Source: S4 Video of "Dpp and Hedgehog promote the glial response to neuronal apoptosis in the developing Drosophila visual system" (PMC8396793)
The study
The authors use the developing eye disc of Drosophila larvae to ask how glial cells respond when neighbouring retinal cells die, and which signalling pathways are involved. Eye disc glia are born outside the disc and migrate onto it from the optic stalk.

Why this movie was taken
It is part of the tests of JNK signalling in glia during normal development, with no cell death induced. The disc is from a hep[r75] mutant; hemipterous (hep) encodes a kinase that transduces JNK signals. Glial cells express GFP (green) under repo-Gal4. The disc is imaged live in culture; a companion movie (S3 Video) shows a control disc. Single panel, 21 frames; frame interval and total duration are not stated. Scale bar 50 µm. A blue line follows the lower edge of the green area in the first frame; by the last frame a red line is also drawn. The lines are not explained, but the methods compare the position of the glial front at the start and end of movies. The narrow green strip at the top is not labelled.

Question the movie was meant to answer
How do glial cells and the edge of the glial area behave over time in a hep mutant disc?

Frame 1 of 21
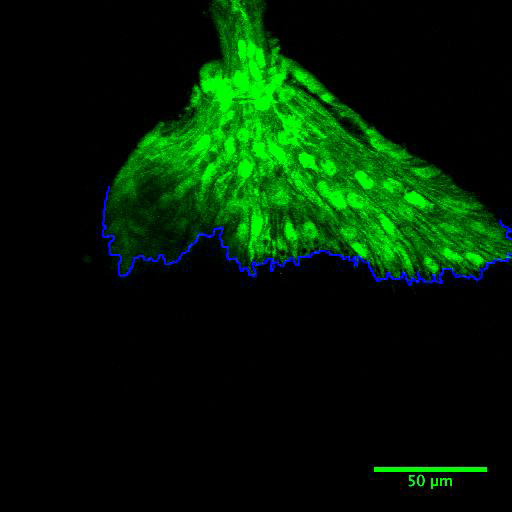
Glia born outside the eye disc have already spread from the optic stalk across the posterior disc. The stalk is probably the narrow GFP-positive strip feeding the fan's apex, where bright cell bodies crowd together. From other work, surface glia migrate along the basal side of the disc toward its anterior. Some of those that meet photoreceptor axons differentiate into wrapping glia, which ensheathe the axons running back through the stalk to the brain. The front normally stays behind newly forming photoreceptors, keeping glial cover matched to retinal growth.

Here repo-Gal4 drives GFP in glia only, so the dark tissue ahead is not necessarily empty; it probably holds unlabelled retinal and progenitor cells. Oval cell bodies lie scattered through the fan, some close to the front, among fine streaks converging on the stalk, probably glial processes following axon bundles. The traced front is uneven, about 75 µm from the stalk at mid-fan.

Hep is the kinase that activates the fly JNK, Basket, and the mutation affects the whole disc, not just glia. Glia have evidently entered and spread in this mutant, although maternal Hep could have helped earlier. The test is whether they keep moving and whether the front advances, stalls or retreats; one frame cannot say.

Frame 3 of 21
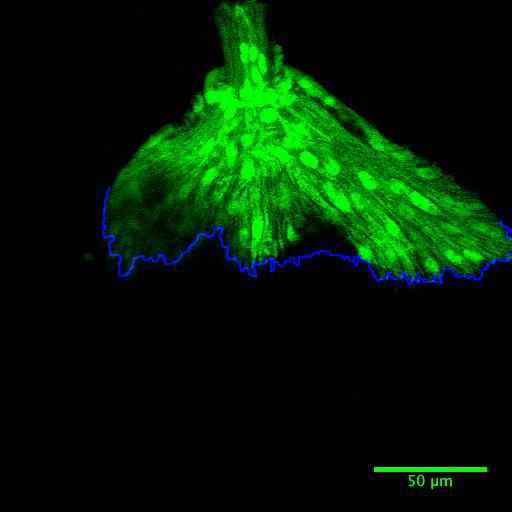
The glial front does not advance over these frames, and at mid-fan glial signal disappears from a patch roughly 25 µm wide and 15 µm deep, behind the starting line. Shape favours a change in depth over retreat: the patch darkens in place, one cell body fades out and its neighbour dims, and none is seen moving back toward the stalk. The curved disc has probably tilted or settled, leaving this stretch outside the optical section. Local glial retraction or loss remains possible, and a later return of the same cells would argue against it.

Elsewhere, glia on the broader flank keep their order and spacing along the fibre-like streaks, and their front still lies close to the line. Most shift together by only a few micrometres, while the crowded cells at the stalk junction shift slightly toward the fan, which looks more like tissue deformation than individual migration. So far nothing separates a hep effect from culture settling.

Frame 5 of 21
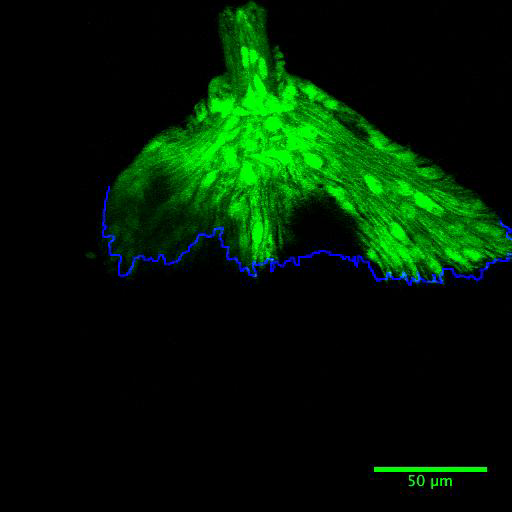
The gap in the glial sheet deepens to about 25 µm toward the stalk, still without any glia visibly migrating backward. The cell body on its inner flank drops out first, then another nearer the stalk fades almost in place, and an elongated cell on the gap's border thins as the dark area reaches it. This rounded, soft-edged expansion fits a domed disc pushing unlabelled retinal tissue through the optical section better than coordinated retraction, although local process withdrawal or glial loss is not excluded.

On the broader flank, several cell bodies near the front dim while the streaks between them sharpen. The section has probably moved from surface glia toward processes along the axon layer, which supports the depth explanation.

The surviving cell bodies there shift the same way, outward along the fibre tracks, but unequally: a bright one on the gap side moves about 3.5 µm, its bright neighbour and the stalk junction only about 2 µm. The tissue is therefore probably stretching rather than sliding as a block. The fibre tips still sit at the starting line. These glia show no clear net advance of their own, and this deformation makes a hep effect impossible to judge yet.

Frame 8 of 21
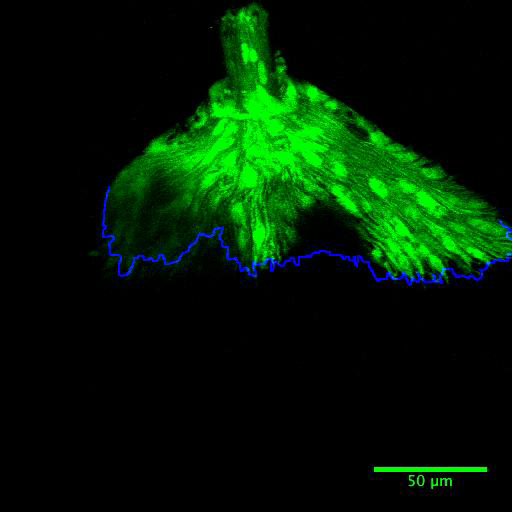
Glial signal is now returning to parts of the gap's edge, so the dark patch was not simply glia pulling back or dying. A cell body reappears on its inner flank, hazy processes refill the margin beside the central fibre bundle, and the elongated cell on the opposite border, which had thinned, is broad and bright again. A further cell body gains signal between the gap and the bright broad-flank cells. All of them emerge gradually and nearly in place, without migrating in, which supports glia passing back into the optical section as the disc settles. The core of the gap stays dark, so local loss or process withdrawal there remains open.

On the broader flank, dimmed cell bodies also brighten, while their neighbours shift by only about 1–3 µm. Process tips still end at roughly the starting line, with unlabelled slits opening between them. These hep mutant glia therefore show neither clear advance nor coordinated retreat there; only a control can tell whether that stasis reflects lost JNK signalling.

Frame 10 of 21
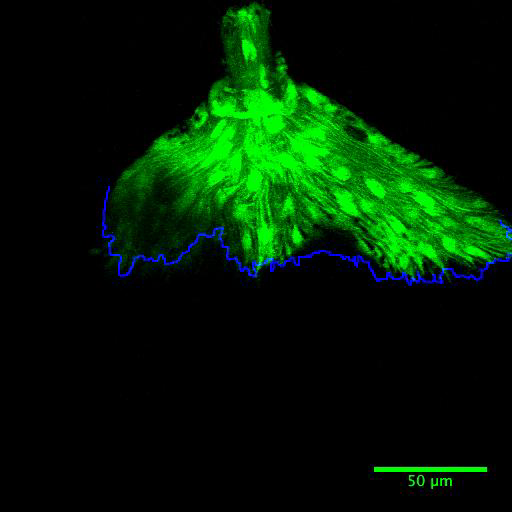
The glial sheet is filling back in across most of the gap, which weakens the idea that glia in its core had died or been lost. The dark area shrinks from about 20 to 12 µm deep as GFP-positive processes reappear across its floor. Two cell bodies beside the central fibre bundle go from absent to faint to bright almost in place. Migrating glia should instead show a path from a neighbouring position, so these cells have probably returned to the optical section. Process regrowth could contribute but would not explain whole cell bodies emerging this way.

The tissue also draws together slightly: central glia shift about 2 µm toward the gap and the nearest broad-flank glia 1 µm or less, while the narrow flank's outer edge moves inward from the starting line. This fits a flattening or relaxing disc.

In the stalk, by contrast, glia part company. The elongated cell body nearest the fan moves about 2 µm toward it, while the pair behind it moves about 2 µm the other way and the junction beside them stays nearly still. The leading cell may be migrating into the disc, the normal route for eye disc glia, although local stretching of the stalk would also separate them.

Fibre tips in the central bundle and on the broad flank remain near the starting line, so the refilled gap restores old cover and is not an advance of the hep mutant front.

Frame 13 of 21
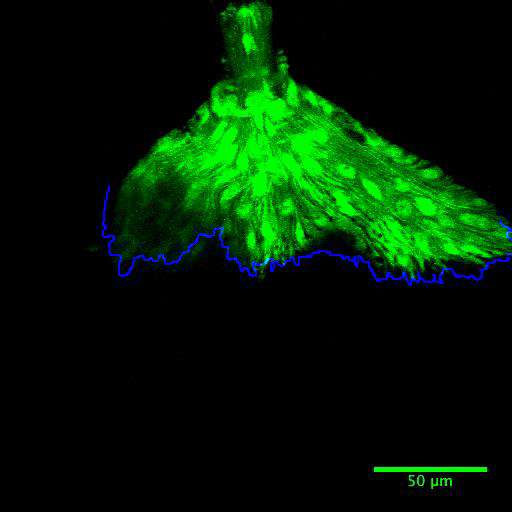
A glial cell in the stalk now appears to enter the fan, so the route onto the disc is still open in this hep mutant. The elongated cell body nearest the disc keeps moving toward it, its leading end reaches the crowded junction and the cell merges with the glia there, leaving only a tapering tail in view. It dims as it arrives, so a change in depth may hide part of its path. The cell bodies behind it shift about 3 µm the other way; the stalk's far end moves outward too, by only 1–2 µm, so stretching explains part of that.

On the broad flank, two neighbouring cell bodies draw about 3 µm closer: one shifts outward while the other moves toward the gap. A brighter cell farther out slides 2–3 µm toward the front. These unequal paths are harder to explain by uniform drift, so some glia may be crawling individually, although uneven deformation or cells sliding through the optical section could look alike. A hazy cell body becomes clearer about 4 µm nearer the gap than one seen before, which could be movement or a return into the section.

The front still does not advance. The gap narrows to roughly 20 µm but becomes little shallower, process tips in the central bundle stay around the starting line, and the narrow flank's dim margin draws in farther. Local motility without directed progress is possible, but loss of JNK cannot yet be blamed.

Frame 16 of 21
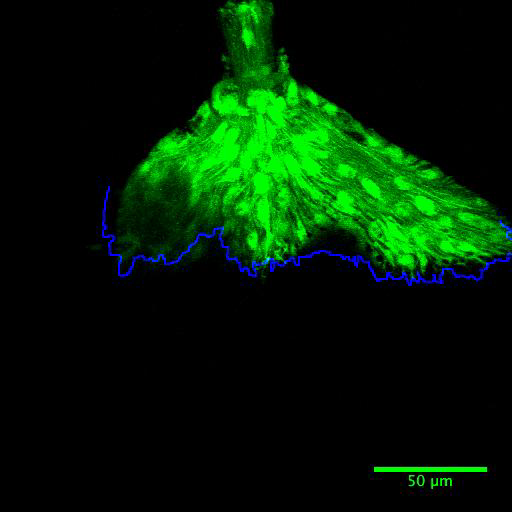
Individual hep mutant glia can still move, and the clearest movement is now backward. One cell body in the central bundle lengthens along the fibre tracks and shifts 8–9 µm toward the stalk, nearly all of it by frame 15, while the cell beside it near the front and the bright one ahead of it on its path barely move. This traceable, solitary path is hard to explain by disc tilt. A bright tail still runs from the cell body to the front, so the cell is probably drawing its nucleus back along a process that stays in place rather than leaving the front. In cultured discs from other work, wrapping glia nuclei travel up and down along axons and many move backward (PMC5042436), so this need not be a defect. A hazy neighbour also shifts stalkward but dims, so depth may contribute there.

The remaining stalk cell moves about another 2 µm away from the disc, but the stalk's far end shifts the same way by a little over 1 µm, so stretching of the stalk could account for most of this and crawling is not needed.

Broad-flank glia largely hold position. At the central tips, processes form loops around unlabelled spaces, perhaps axon or retinal cell groups. The front stays near its starting line and the gap persists. Motility without net advance therefore looks likelier, but attributing it to JNK loss still requires the control.

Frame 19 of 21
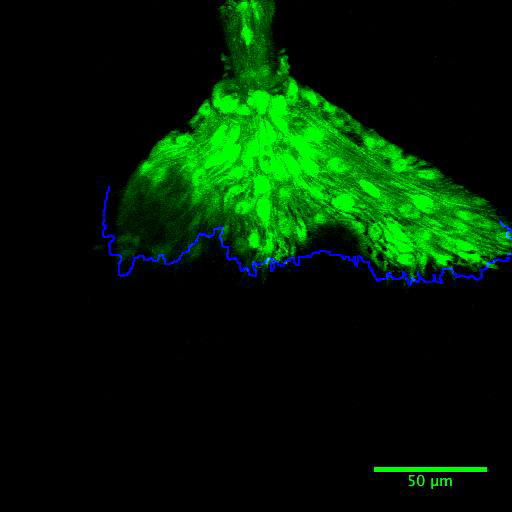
Glia in the hep mutant keep rearranging within the fan, but the front gains no ground. On the broad flank, one cell body midway between stalk and front moves steadily about 5 µm along the fibre tracks toward the stalk. The bright cell next to it stays almost still, so this is probably a second case of individual backward movement, by crawling or by a nucleus travelling along a process. The central cell that moved back earlier stays where it stopped and becomes shorter, which suggests intermittent travel.

Nearer the outer margin, one cell body thins and disappears while another appears about 8 µm away, beside the marginal cells. A sideways move is possible, but the abrupt switch fits equally well with cells changing depth.

A glial cell body becomes clearer on the gap's broad-flank edge, yet the core remains dark. Process tips still end near the starting line. Blocked motility alone therefore seems an unlikely cause of the static front. Backward-moving cell bodies do not by themselves show lost forward guidance, because wrapping glia nuclei normally shuttle along axons; a weak forward bias remains possible, and culture conditions could also contribute.

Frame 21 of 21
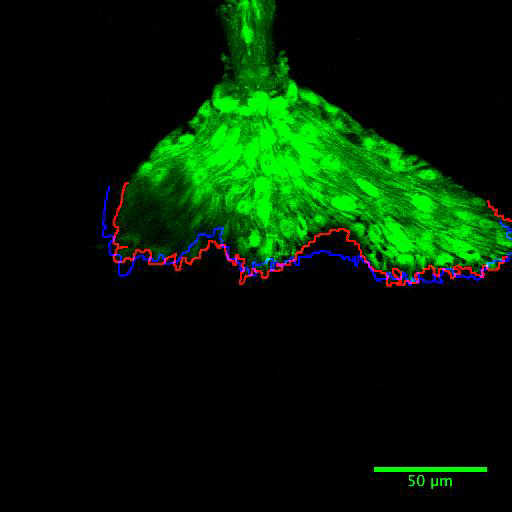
The hep mutant glia end the movie with no consistent forward advance. The final trace overlaps the starting line at the central bundle and mostly stays within 2–4 µm on the broad flank. It falls about 10 µm behind across the gap and 5–8 µm inward at the narrow flank's outer edge, but gains about 6 µm at the notch beside the central bundle, where the signal is faint. The gap and dim narrow flank are where depth changes are most likely, so these differences need not be retreat or migration. Over the whole front, the median displacement is about zero.

The broad-flank glial cell body that was moving backward shifts about another 3 µm stalkward while its bright neighbour barely moves. It also dims, so a change in depth may contribute to its path.

Glia here therefore rearrange without extending their territory. In the companion control disc, a fringe of glial processes grows past the starting line along nearly the whole front, by a median of about 5 µm. That contrast fits a need for hep in glial advance, but the control's stalk also shifts 5–7 µm toward the disc, so part of its gain may be tissue displacement. From other work, the front follows the slowly advancing wave of photoreceptor formation, and neither movie's duration is stated. A whole-disc mutant also cannot show that glia themselves need hep.

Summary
Eye disc glia enter through the optic stalk and spread along the disc. From other work, some then ensheathe photoreceptor axons. In this hep mutant, GFP-positive glia already form a fan at frame 1, with processes converging on the stalk.

By frame 5 glial signal has gone from a mid-front patch. Cell bodies and processes reappear almost in place between frames 8 and 10, so most of that change was probably glia leaving and re-entering the optical section as the disc deformed. The gap's core stays dark through frame 21, and local loss or process withdrawal there remains possible.

Between frames 8 and 13 one stalk glial cell moves to the junction and merges with the fan, so glia can probably still enter. From frame 13, neighbouring cell bodies move unequally. One in the central bundle travels 8–9 µm stalkward by frame 16, and another on the broad flank moves back between frames 16 and 21. Despite this rearrangement, process tips in the central bundle and broad flank end close to the starting line. Frame interval is unstated, so no speeds can be given.

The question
The glial front shows no overall advance, although individual glia probably keep moving. Frames 1 and 21 show this best: the median displacement between the two traces is about zero. They nearly coincide at the central bundle and broad flank, with the final trace about 10 µm behind over the gap and about 6 µm ahead at the notch. Frames 8 to 21 show individual movements.

In the control disc of S3 Video, glial processes pass the starting line along nearly the whole front, by a median of about 5 µm over 20 frames. The contrast is in the direction expected if hep supports glial advance. However, the control's stalk shifts 5–7 µm toward the disc, so some of that gain may be displacement of the tissue, and depth changes blur the mutant's gap and narrow flank.

One disc of each kind cannot show that JNK loss causes the static front, or in which cells. In other work, active Hep in retinal progenitors was enough to draw glia too far forward, whereas changing JNK signalling in glia had no major effect on their migration (PMC5360344). Settling it requires replicate discs, both movies' durations, front position measured against disc landmarks, and glia-specific hep knockdown or rescue.

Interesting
1. Two cell bodies move stalkward along fibre tracks while close neighbours stay put (frames 13 to 21). The central one keeps a tail reaching the front, which favours nuclear movement within a stationary glial cell over backward crawling. In other cultured eye discs, wrapping glia nuclei move up and down along axons and many go backward (PMC5042436), so this may be normal behaviour. Moderately sure of movement, unsure of mechanism. Test: three-dimensional imaging of sparsely labelled wrapping glia with nuclear and membrane markers.

2. Glial processes form loops at the central tips (frame 16), and ring-like profiles surround dark centres (frame 21). They may enclose axons, retinal cells or engulfed debris, or be vacuolated glia. Rounded dark spaces also open behind the front late in the control, so they are probably not specific to hep loss and could reflect culture. Confident of the shapes, unsure of their meaning. Test: neuronal membrane, death and lysosomal markers, compared with freshly fixed discs.

3. Stalk glia part in opposite directions: one moves into the fan (frames 8 to 13) while those behind shift about 6 µm away from the disc (frames 10 to 21). The stalk's far end moves outward about 5 µm over the same frames, so stretching may explain most of the outward shift, and fewer bright cell bodies remain in the stalk. Moderately sure of the entry, low confidence that the outward shift is migration. Test: photoconvert stalk glia and track them against a stalk landmark.

